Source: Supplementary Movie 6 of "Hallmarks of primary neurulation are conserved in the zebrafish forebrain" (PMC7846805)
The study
The authors use fixed tissue and live confocal imaging of zebrafish embryos, between about 2 and 10 somites (roughly 10-14 h post fertilization), to examine how the anterior neural plate is shaped into the forebrain.

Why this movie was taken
It follows the neural folds (the lateral edges of the anterior neural plate) in a living embryo seen from the dorsal side. No drug or morpholino treatment is mentioned. Membrane-targeted GFP (green) is expressed mosaically, so it outlines only some cells; unlabelled areas are not necessarily empty. Green is overlaid on brightfield (grey), which shows overall tissue shape. Single panel; anterior appears to be left, judging from the asterisk. Red asterisk: apex of the arch-shaped neural folds, which lies anteriorly. White double-headed arrow: distance between the folds. Other white arrows and a dotted outline are authors' marks. The printed clock, read as h:min:s, runs from 00:47:15 to 02:02:45; its zero point is not stated. No scale bar is visible in the frames provided.

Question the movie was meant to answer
How do the two neural folds behave over time, and is this behaviour uniform along the anterior-posterior axis?

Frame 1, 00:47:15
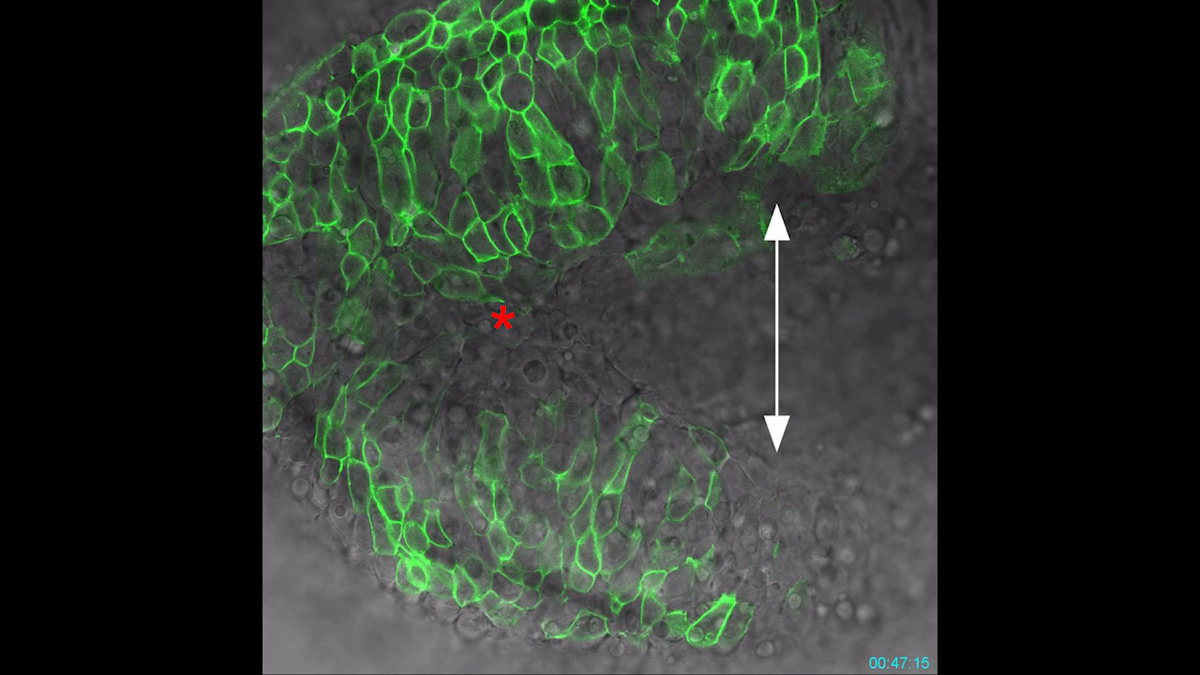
The anterior neural plate of this embryo is partway through becoming a forebrain: its two lateral edges, the neural folds, meet in an arch at the anterior apex (asterisk) but remain far apart behind it, as the double-headed arrow marks. Along much of the zebrafish axis, neural plate cells converge on the midline and the plate infolds into a solid keel or rod, whose lumen opens later, whereas amniote folds rise, meet and fuse over an open groove. The zebrafish forebrain is closer to the amniote pattern: other live imaging shows its folds elevating and fusing around a lumen (PMC10659374). Convergence is known to draw on cell elongation, directed migration and, in some regions, apical constriction. The movie asks whether the folds here approach each other, and whether they do so evenly or progressively from some starting point.

Membrane GFP outlines many cells stretched roughly mediolaterally within both folds, an orientation suited to movement toward the midline, though one frame cannot show that they are moving. Near the apex, labelled cells are packed close to the midline, and one tapers to a point beside the asterisk, possibly a protrusion. Farther back, a broad, faintly labelled cell extends into the gap from one fold; it is probably a flat surface cell, perhaps non-neural ectoderm or periderm. Mosaic labelling leaves the remaining gap's cell content unresolved.

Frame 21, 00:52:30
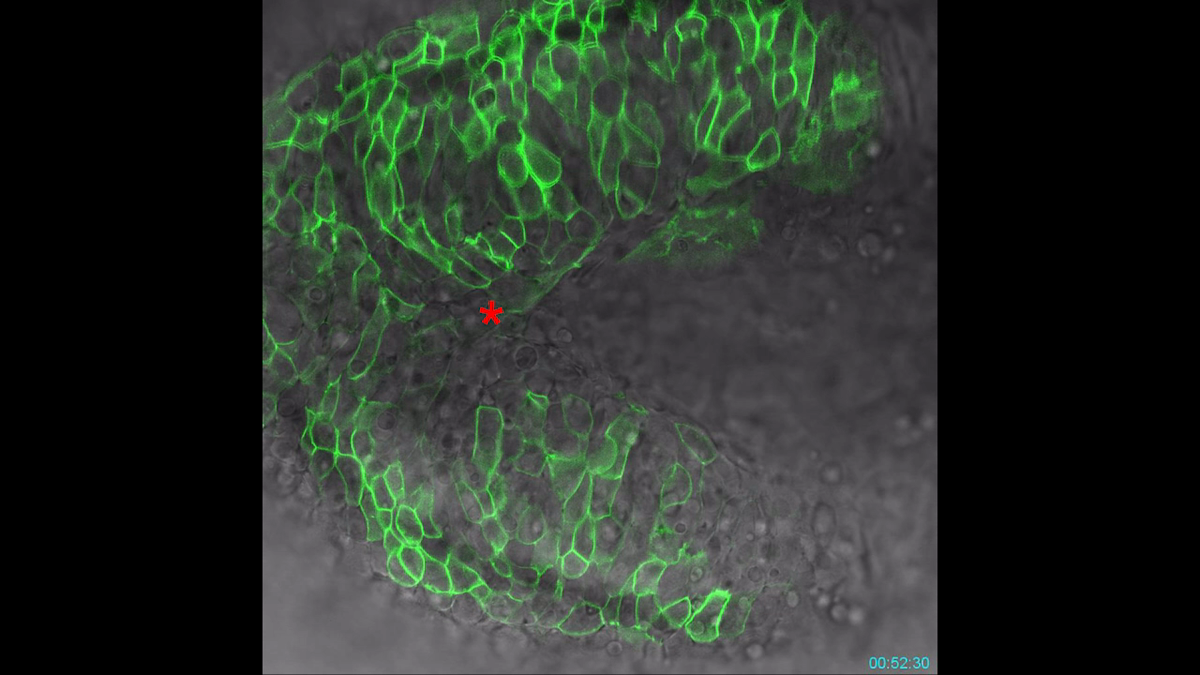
Both folds are already converging. Labelled cells of both folds move toward the midline over these five minutes, and those of the more heavily labelled fold travel farthest, with its outer cells advancing about twice as far as the cells near its edge. That fold is therefore narrowing from side to side while it moves in. The free edges are too indistinct this early to say how much the gap itself closes.

The edge nearest the apex changes its outline. In the more labelled fold, blunt, bulging cells give way to a straighter border, with thin, faintly labelled cell profiles lying along it toward the asterisk. The edge cells may be stretching along the border, or a flatter covering layer may be coming into view; tension along the border could straighten it too, but this movie does not measure tension.

Several cells deeper in the fold also change from filled, face-on membrane to crisp outlines, so the tissue is probably moving through the optical section, and some shape changes may reflect a new depth. The broad cell in the gap keeps its diffuse membrane signal and stays outside the packed fold cells, consistent with a flat surface cell.

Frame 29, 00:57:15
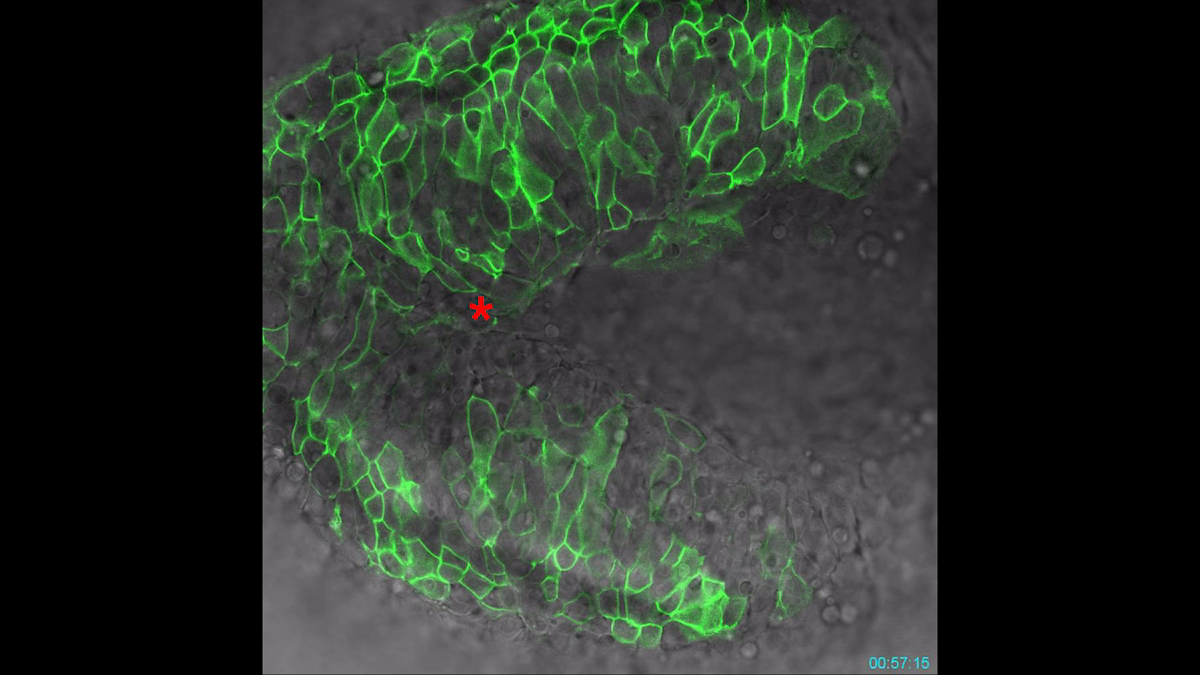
The folds keep drawing together: labelled cells along both edges behind the apex shift toward the midline, and the marked gap between them narrows by roughly a tenth. The more labelled fold's outer cells again advance farther than its inner ones, so that fold is still compacting as it moves. The edge cells also slide anteriorly, but the apex and surrounding tissue drift the same way, so only the medial component is good evidence of convergence. Closer to the apex, the less labelled fold's border barely advances, so these five minutes do not establish a front-to-back order.

Beside the apex, the small edge cells lose their open, separate outlines as their membrane condenses into a bright cluster with a tiny ring. Their medial ends may be narrowing, or a bleb or thin process may be crossing the section; without a myosin or actin marker, constriction remains a guess. Labelled cells newly appearing at the rear of the less labelled fold indicate continued movement through depth. The broad surface cell stays beside its fold edge and shifts with it, so it is probably carried along with the fold.

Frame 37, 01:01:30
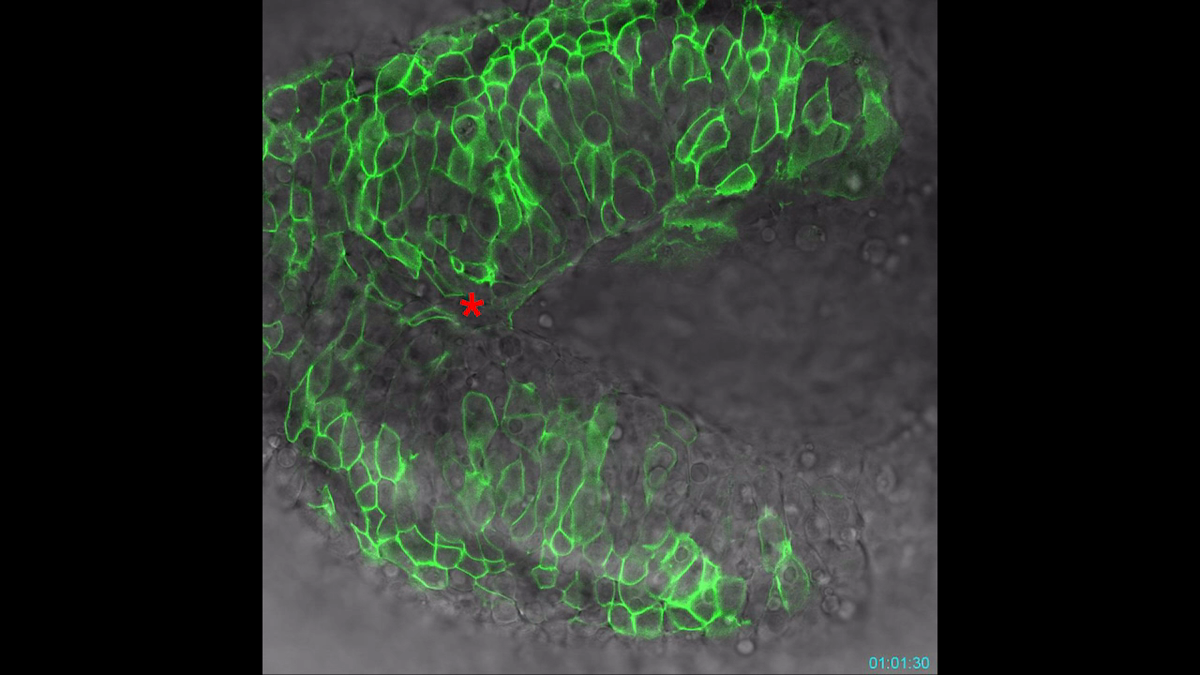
The folds keep converging steadily, and both contribute. In the more labelled fold the outer cells again advance more than the edge cells, so that fold compacts; in the less labelled fold the bulk of the cells moves in together, although one labelled cell at its edge farther back holds its place. The gap narrows by roughly a tenth. The apex drifts anteriorly with the surrounding tissue, so this interval gives no clear sign of closure progressing backward from it.

At the mouth of the gap, a thin labelled process or membrane edge appears at the end of the interval, reaching from the more labelled fold across to the other side. It may be a first protrusion between the folds, or the rim of a thin cell.

Deeper in the fold near the apex, a group of broad, face-on cells becomes narrow, bright strips that reach medially toward the membrane-rich cluster at the edge. These cells may be squeezing between neighbours, but movement through the optical section could produce the same change. The cluster persists, making a passing bleb less likely, though it still does not prove constriction.

The broad surface cell now stays nearly still medially as fold cells close on it, so the two layers may slide past each other rather than the fold simply carrying it.

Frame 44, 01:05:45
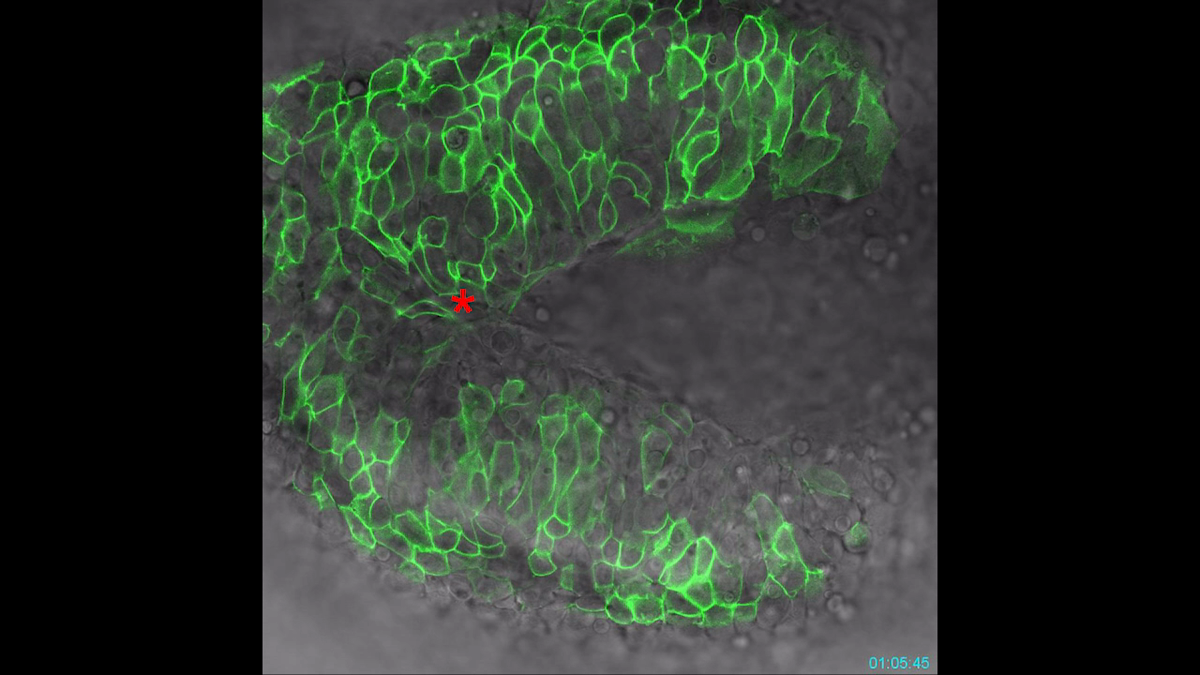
The two folds are behaving differently as they converge. The more labelled fold is compacting from side to side: its outer cells advance about twice as far as the cells near its edge. The less labelled fold moves in largely as a unit, its outer margin keeping pace with its inner labelled cells. The gap behind the apex narrows only slightly. In the compacting fold, tissue is probably being accommodated by cells packing together or moving deeper; the steady change in which profiles are in focus fits movement through depth but cannot separate these.

At the mouth of the gap, the thin labelled strand from the more labelled fold fades and then reappears across to the other side, so it is probably a short-lived process or a thin cell's moving rim.

Beside the apex, the membrane-rich cluster opens into distinct, wider cell outlines, so my guess of narrowing medial ends is weakened; overlapping membranes crossing the section are now likelier. The bright strips deeper in the fold similarly become separate cell borders.

The broad surface cell holds its place as the fold-edge cell closes on it, again suggesting that the layers slide. The apex mainly drifts anteriorly with neighbouring tissue, still giving no clear front-to-back closure.

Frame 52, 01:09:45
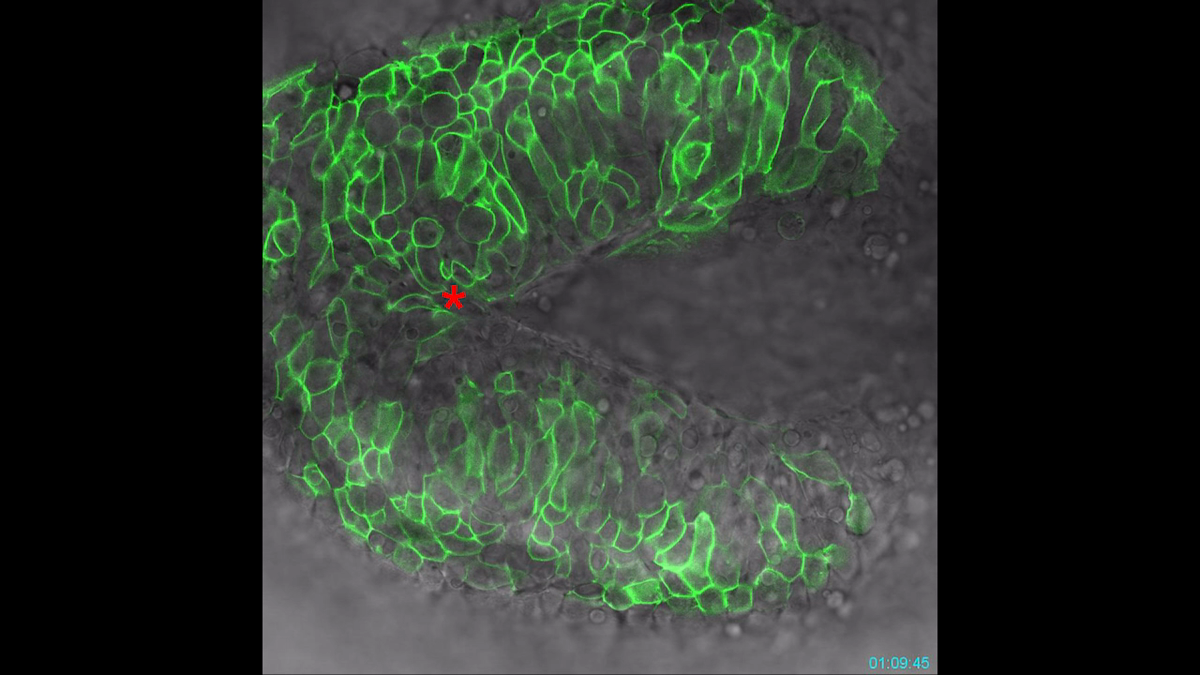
The folds keep converging, with the less labelled fold moving faster: its inner border, nearby labelled cells and outer margin all shift toward the midline by similar amounts, so it again comes in as a unit. The more labelled fold's outer cells advance while its edge hardly moves, so it continues to compact. The gap narrows modestly, and both borders look straighter as they run into the apex, but the apex again drifts with its neighbours, so zippering remains unproven.

Beside the apex, one cell changes from an angular outline to a smooth ring within about two minutes and stays round, next to a larger round cell. Mitotic rounding is plausible, since neural progenitors commonly round up before division, but no division occurs here, and a new section through the cell could look similar.

The broad surface cell's exposed area shrinks as the fold-edge cell meets it, consistent with layers sliding. At the rear of the less labelled fold, a faint flat cell gains a crisp, elongated outline, probably by entering the section.

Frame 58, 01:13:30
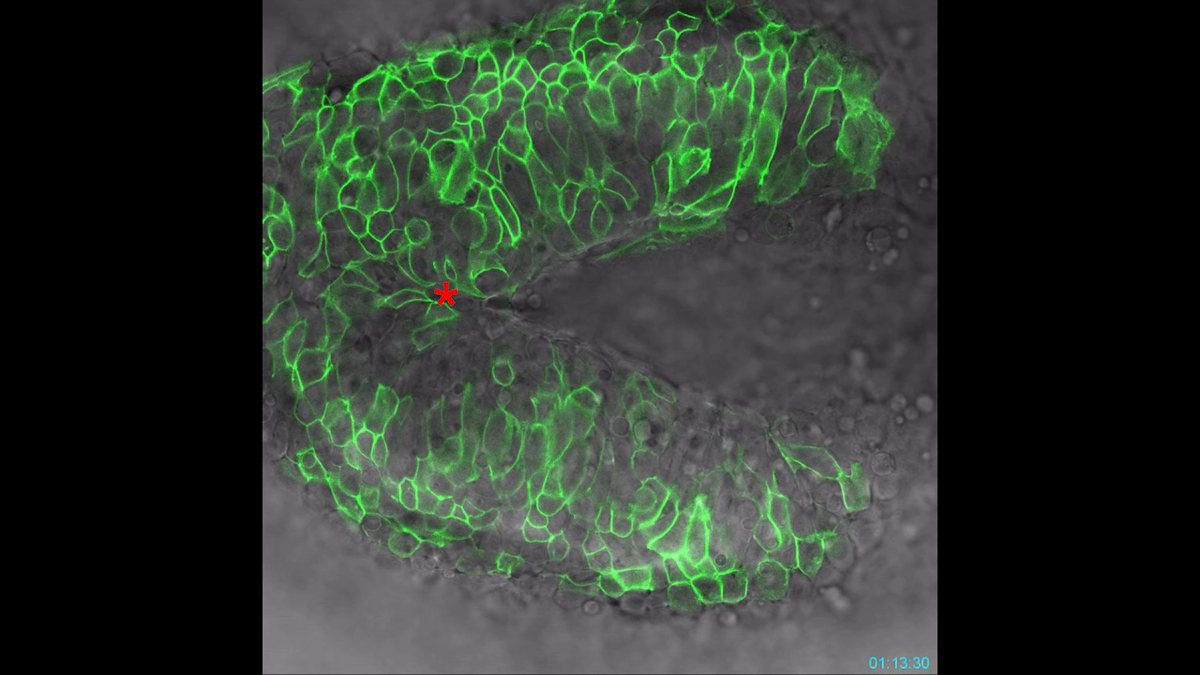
The folds keep closing. In the field the less labelled fold moves farther, its inner cells and outer margin together, while the opposite edge behind the apex almost holds its place. The apex, however, also shifts toward the more labelled fold, and measured against it the two folds contribute about equally, so the asymmetry is probably movement of the midline or of the embryo. Movement of whole bands of cells still fits tissue-wide convergence better than traction on the edges alone.

The mouth of the gap sharpens to a narrow notch, and a thin strand, labelled at its base on the more labelled fold, spans it from edge to edge. It could be a process reaching across, or the rim of a thin cell seen edge-on.

Around the apex, slender cell profiles from both sides point toward the asterisk, and a faint cell just across the midline acquires a complete elongated outline. Cells may be wedging in as the sides meet, but the section may simply be cutting them at a new level. A rounded profile also appears at the edge just behind the apex.

The smaller round cell stays round without dividing, so mitosis remains possible but unproven. Its larger neighbour's crisp border blurs in place, favouring movement through depth as the explanation for that cell.

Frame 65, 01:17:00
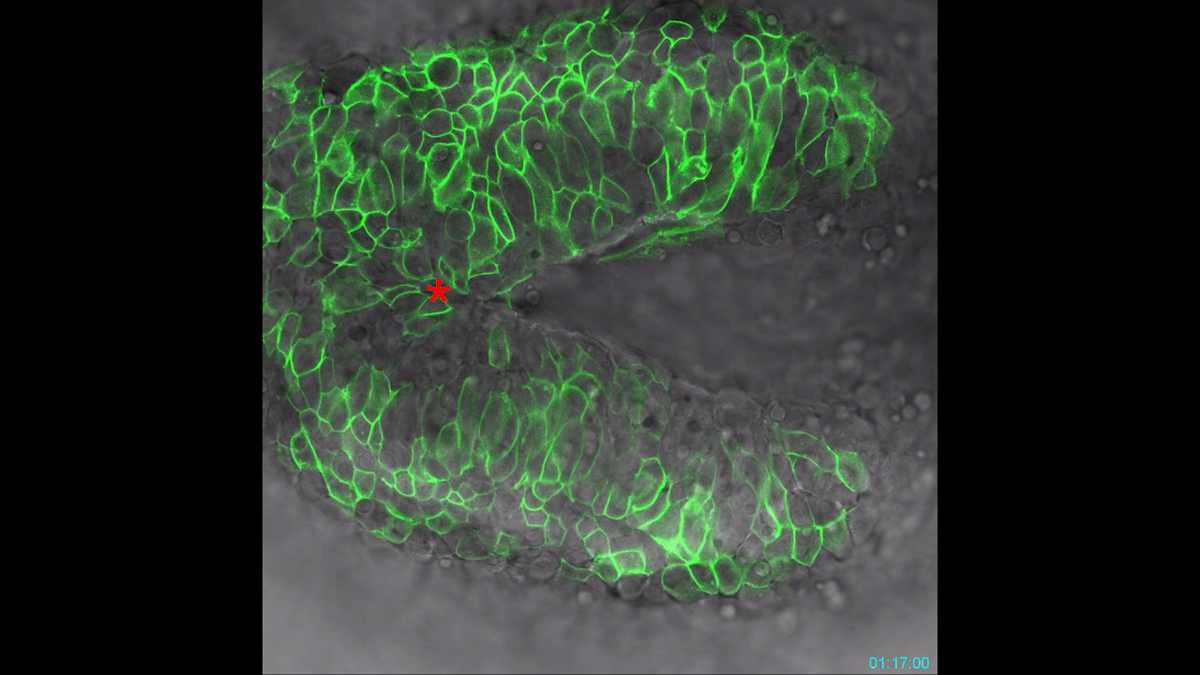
The folds keep converging and now appear to be linked at the mouth of the gap. From about 01:16 a thin labelled process runs from the edge of the more labelled fold across the narrow mouth toward the opposite edge. In mouse, protrusions from the neural fold tips are required to complete closure (PMC4846376), so a bridging role is plausible here, but membrane GFP cannot show adhesion.

The less labelled fold moves in as a unit while the other compacts, its outer cells advancing more than its edge. Measured against the apex, which also shifts toward the more labelled fold, the two contribute similarly. The gap narrows by about a tenth.

In the less labelled fold near the apex, a small rounded profile becomes a longer one oriented toward the midline. The cell may be extending medially, although a different depth could also expose more of its length. Just behind the apex, the rounded edge profile gives way to pointed outlines along the border, and a broad patch of membrane appears anterior to the apex, tapering toward it.

The small round cell shrinks and becomes irregular without visible daughters, which weakens the mitosis reading; leaving the section or blebbing remain possible. Its larger neighbour regains a crisp, round border, so the earlier blur was probably a focus change and the cell could still be mitotic.

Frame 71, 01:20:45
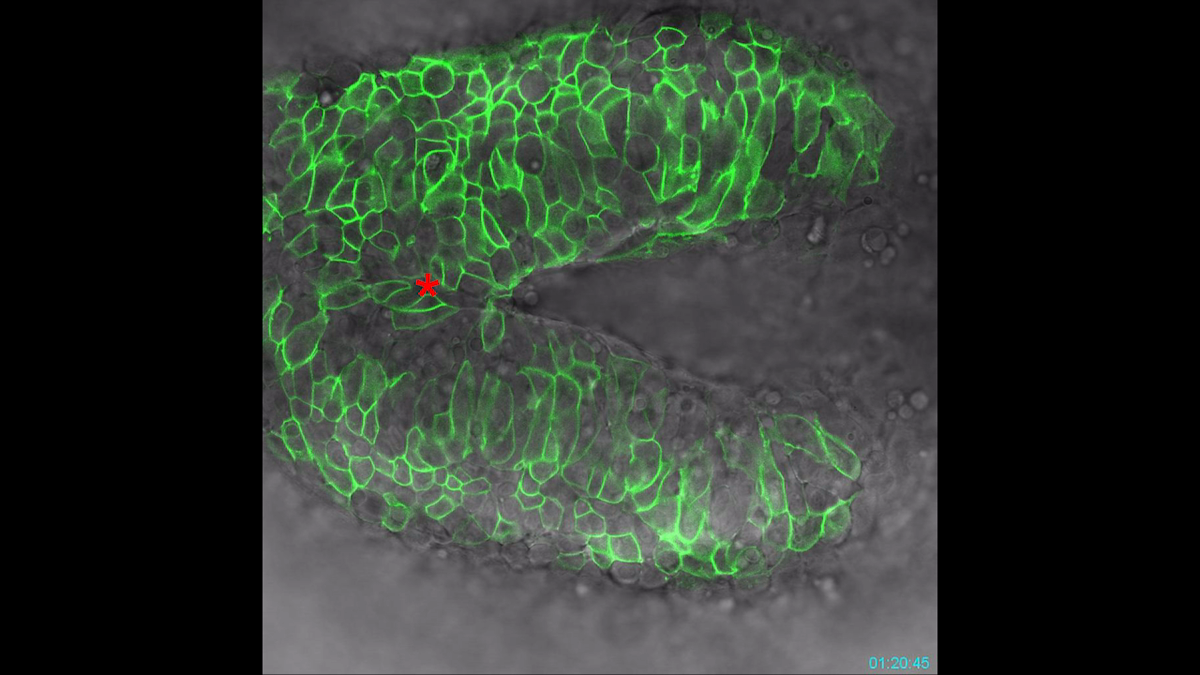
The two sides now make close contact just where the arch opens, and both contribute to it. The process bridging from the more labelled fold widens into a small closed profile lying in the mouth of the gap. Opposite it, a labelled cell of the less labelled fold narrows at its medial end until its tip reaches the seam beside that profile, and membrane signal concentrates there. Cells are probably extending or wedging into the seam; adhesion cannot be judged. Nearby cells and the apex drift anteriorly while the mouth of the gap moves slightly backward. This is the first hint that the seam is lengthening backward, though one contact does not prove zippering.

The less labelled fold still moves in as a unit. The other fold's outer margin shifts medially more than its inner edge, so that fold is compacting from side to side.

The small round profile near the apex dwindles to a speck without daughters, while neighbouring cells show complete, polygonal outlines. Departure from the section or a shrinking bleb now seems likelier than mitosis. The broad surface cell's exposed strip becomes fainter and narrower as the fold edge covers it or it leaves focus.

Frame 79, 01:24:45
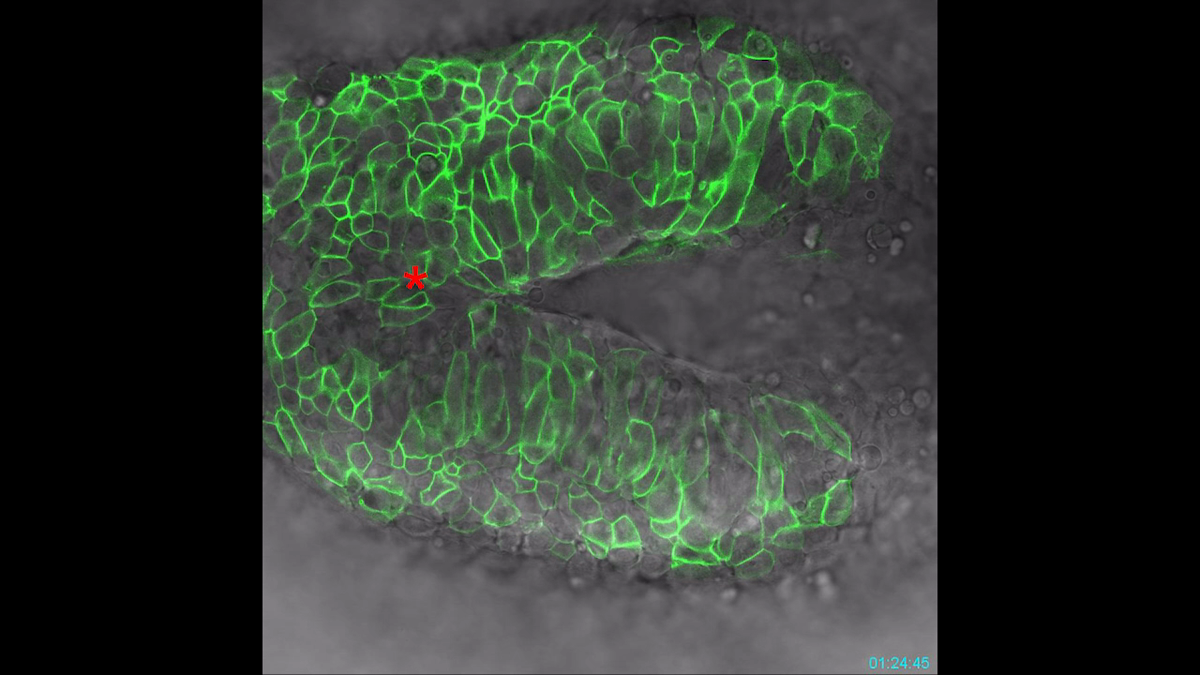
The seam between the two sides is probably lengthening backward: the apex and neighbouring cells drift anteriorly, yet the mouth of the open gap lies farther behind them than four minutes ago. This strengthens the earlier hint of front-to-back closure. The small profile that spanned the mouth disappears partway through, leaving spots of membrane along the opposite border, as if a bridging process had withdrawn or been left in contact there. Just behind the apex, edge cells of the more labelled fold change from broad outlines into slender, slanting profiles that run along the seam and point backward. These cells may be stretching and extending processes across the seam, but membrane GFP cannot show adhesion.

The cell I described as wedging in no longer tapers; its medial end is broader and its tip is out of view, so that contact was transient or left the section.

Both folds contribute. The less labelled fold advances largely as a unit, while the other's outer and deeper cells shift medially more than its edge, so tissue is still being compacted there. One round lateral cell loses its crisp ring without visible daughters, which leaves its mitotic state unresolved.

